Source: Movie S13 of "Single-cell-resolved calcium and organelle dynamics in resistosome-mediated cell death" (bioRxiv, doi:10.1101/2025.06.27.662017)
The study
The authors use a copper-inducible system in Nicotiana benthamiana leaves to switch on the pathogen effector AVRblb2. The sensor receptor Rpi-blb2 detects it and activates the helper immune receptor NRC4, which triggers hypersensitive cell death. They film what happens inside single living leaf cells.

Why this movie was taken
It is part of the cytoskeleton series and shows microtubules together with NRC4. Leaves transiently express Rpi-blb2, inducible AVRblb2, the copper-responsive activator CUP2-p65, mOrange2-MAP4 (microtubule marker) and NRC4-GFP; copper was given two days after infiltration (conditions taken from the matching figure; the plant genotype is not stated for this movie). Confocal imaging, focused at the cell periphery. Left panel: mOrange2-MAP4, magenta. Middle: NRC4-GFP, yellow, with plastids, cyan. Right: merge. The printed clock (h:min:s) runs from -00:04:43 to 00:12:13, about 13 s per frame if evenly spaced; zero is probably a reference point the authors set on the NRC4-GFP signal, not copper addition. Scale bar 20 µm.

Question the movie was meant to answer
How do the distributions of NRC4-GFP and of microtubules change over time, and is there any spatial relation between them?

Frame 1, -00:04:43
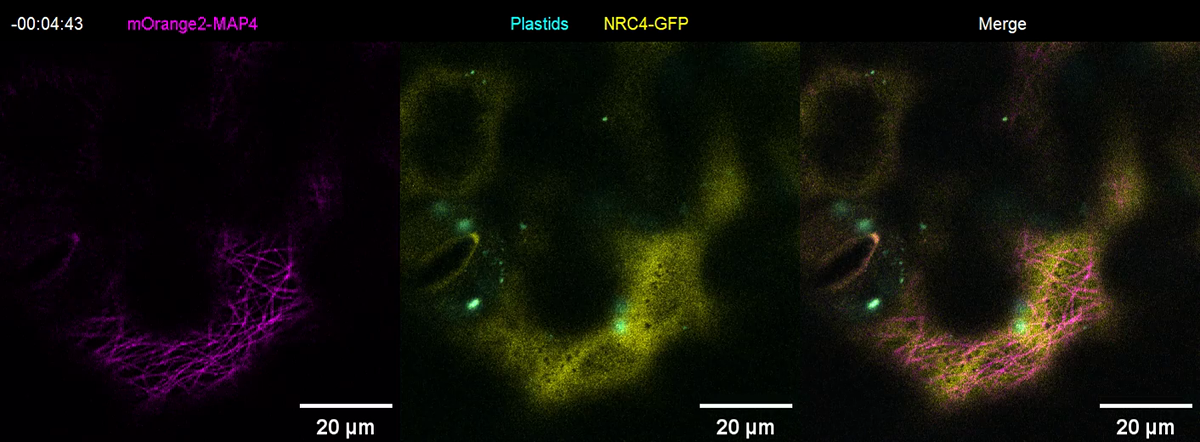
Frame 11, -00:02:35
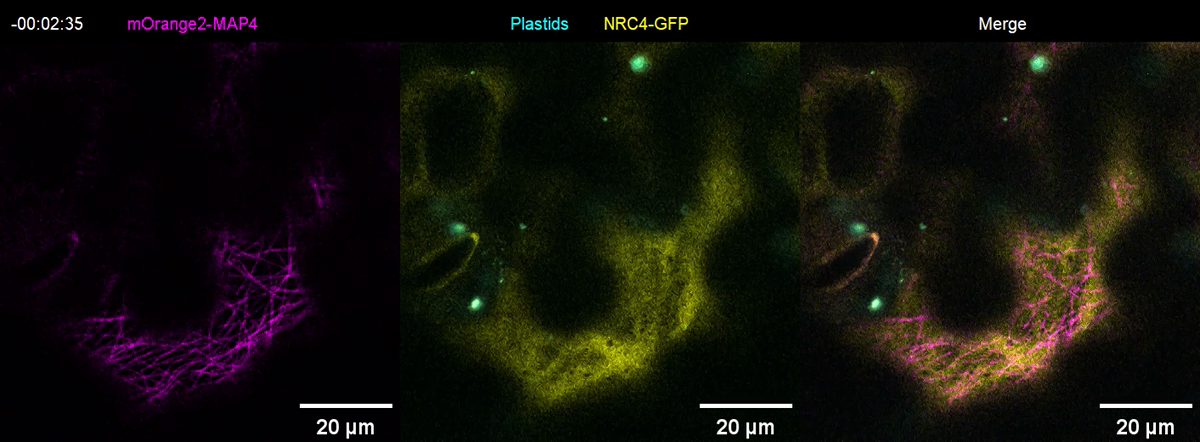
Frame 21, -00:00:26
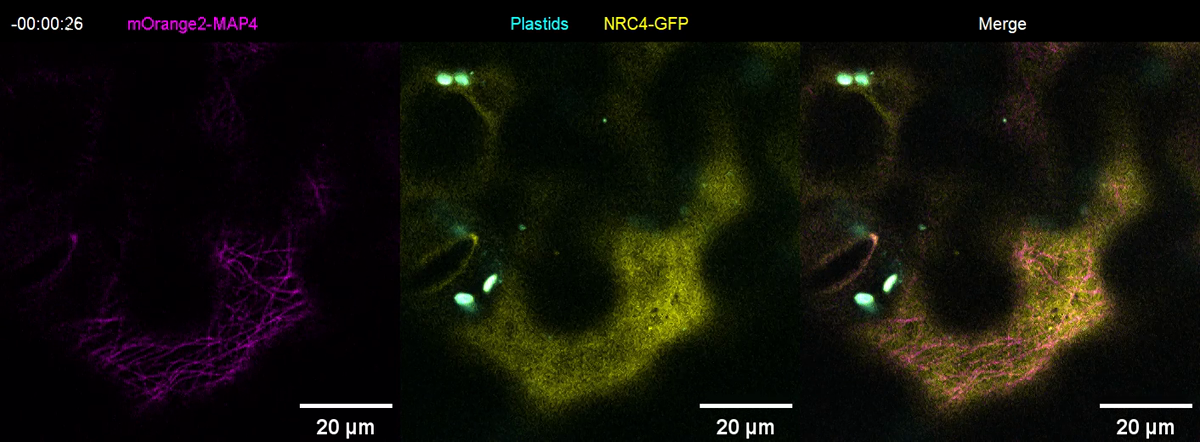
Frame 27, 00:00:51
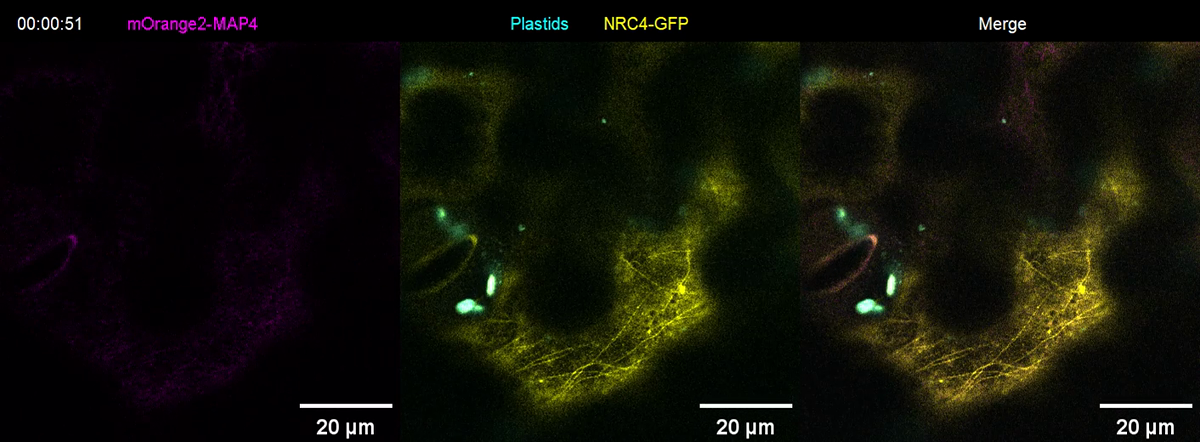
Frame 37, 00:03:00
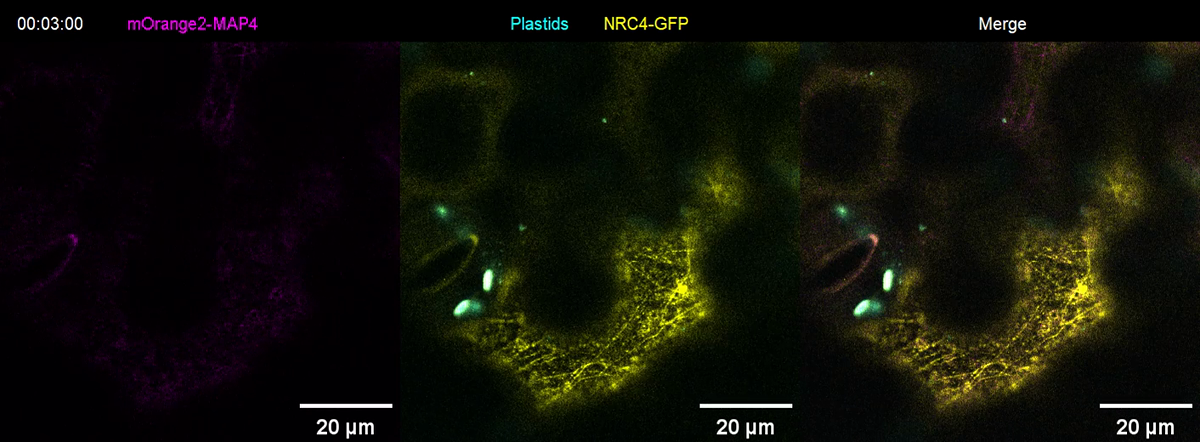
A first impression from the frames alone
Handover on the same tracks: MAP4 leaves first, NRC4 threads appear seconds to tens of seconds later. Seen: MAP4 filaments are crisp at frame 19, dimmer by frame 21 and nearly gone by frames 23-24. NRC4 is almost even at frame 21, shows faint threads at frame 23 and clear threads by frames 25-28, several in the places of former MAP4 lines. The adjacent cell keeps its filaments. Inference: a cell-autonomous signal (calcium, phosphorylation or pH) may strip MAP4 and expose a lattice or lattice-linked membrane that captures NRC4. An immune receptor on cortical filaments would differ from the usual picture of plasma-membrane puncta. MAP4 is the only microtubule marker, so its loss cannot separate release from depolymerisation.

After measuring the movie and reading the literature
Immune receptor threads replace vanishing microtubule label
In one dying leaf cell the microtubule label fades within about half a minute, and over the next minute the immune receptor NRC4 appears as threads on about half of the same tracks, as the source paper itself already reports.

In one leaf epidermal cell the microtubule label and the helper immune receptor NRC4 change places. This is real, partial, and already in the source paper.

What cannot be tested comes first. These data contain no tubulin label, microtubule drug or calcium reporter alongside MAP4, and frames are 13 s apart. The proposed cause, a calcium, phosphorylation or pH signal exposing a lattice, is untested. The track match is clear in 1 of the 2 cells filmed with MAP4.

MAP4 filaments are sharp until frame 20 and collapse by 23, while a neighbouring cell keeps its contrast, which speaks against bleaching, focus or scaling. NRC4 is smoothest at frame 21, faintly threaded at 23 and clearly threaded from 25, as signal leaves the surrounding cytoplasm. Half-times are about 40 s apart, but onsets lie within about one frame, so 'MAP4 leaves first' is not a resolved gap. In S12 the half-times follow the same order, about 110 s apart.

The same-track claim passes the control the first reader asked for: r about 0.47 in register, against a maximum of 0.155 in 1600 shifts and near zero for mirrors. Only about half the thread pixels lie on strong MAP4 lines, and the reverse. Faint MAP4 lines after frame 24 can be bleed-through.

NRC4 threads also form without a MAP4 construct in S3 and S11, so the marker does not create them. In S11 several threads cross former actin cables, yet r with actin is above its null, so actin is not excluded. S12 shows mainly puncta and a weak match. The paper's NRC4 3A variant makes puncta but no filaments, so threads are not a necessary result of puncta formation.

One new idea, that NRC4 favours the last microtubules to vanish, looked promising but failed its control: quiet frames before the loss give nearly the same correlation, and S12 is inconsistent.

The simplest reading for this cell is that NRC4 condenses on the cortex and part of it settles along microtubules, their remnants or linked membrane as the network breaks down. The authors say NRC4 filaments arose where microtubules had been, with disassembly 0.5-1.0 min before puncta; Fig. S9D plots it from this movie; and the Discussion suggests calcium-driven depolymerisation. NRC2 and NRG1 papers I opened describe membrane puncta. What is left as new is measurement, not a finding.

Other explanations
1. Both follow a third scaffold (actin, cortical ER, membrane ridges): about 25%. LifeAct r above. ER is already vesiculated just after NRC4 puncta in S14, with no long threads evident; FM4-64 stays even while NRC4 forms a net in S16. These are different cells, viewed by eye.
2. MAP4 stripped from intact lattices that then bind NRC4 (first reader's mechanism): about 10%. Fits the timing; no test available.
3. Channel bleed-through: under 5% for the handover, because threads brighten as MAP4 light falls, the wrong direction for mOrange2 in the GFP channel; detection is 505-540 and 565-620 nm. It can explain the faint MAP4 lines from frame 24: subtracting 10% NRC4 drops r at frame 28 from 0.47 to 0.03.
4. Focus drift, bleaching or chance overlap: under 2% together.

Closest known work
Nearest: source preprint 10.1101/2025.06.27.662017 (opened): same phenomenon, same movie. New here is only the quantification (overlap against controls, timing, bleed-through).
PMC9975940 (passages): activated NRC2 forms plasma-membrane puncta; no microtubule threads in the passages returned.
PMC10410763 (passages): NRG1 and NRC4 puncta at plasma or haustorial membrane.
PMC11338831 (passages): purified inactive tomato NRC2 forms filaments in vitro; not activated, not in cells.
PMC12310787 (passages): metacaspase 5 is tethered to microtubules and proposed to be unleashed when they break; opposite order (protein leaves).
Not opened, search abstracts only: PMC11212993 (LRRK2 filaments on microtubules); PMC5004006 (oryzalin and wheat HR).

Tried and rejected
NRC4 prefers the last surviving microtubules: rejected as above (first positive). Long-lived microtubules over frames 1-20 preferred: persistence adds nothing beyond brightness (beta -0.01). Late MAP4 lines as surviving microtubules: not separable from about 10% bleed-through. A resolved gap with MAP4 first: onsets within one frame. Clear track repeat in S12: weak only. Actin as the sole track: r 0.25-0.27 against same-time NRC4/LifeAct 0.5-0.7, several threads off cables, but not excluded.

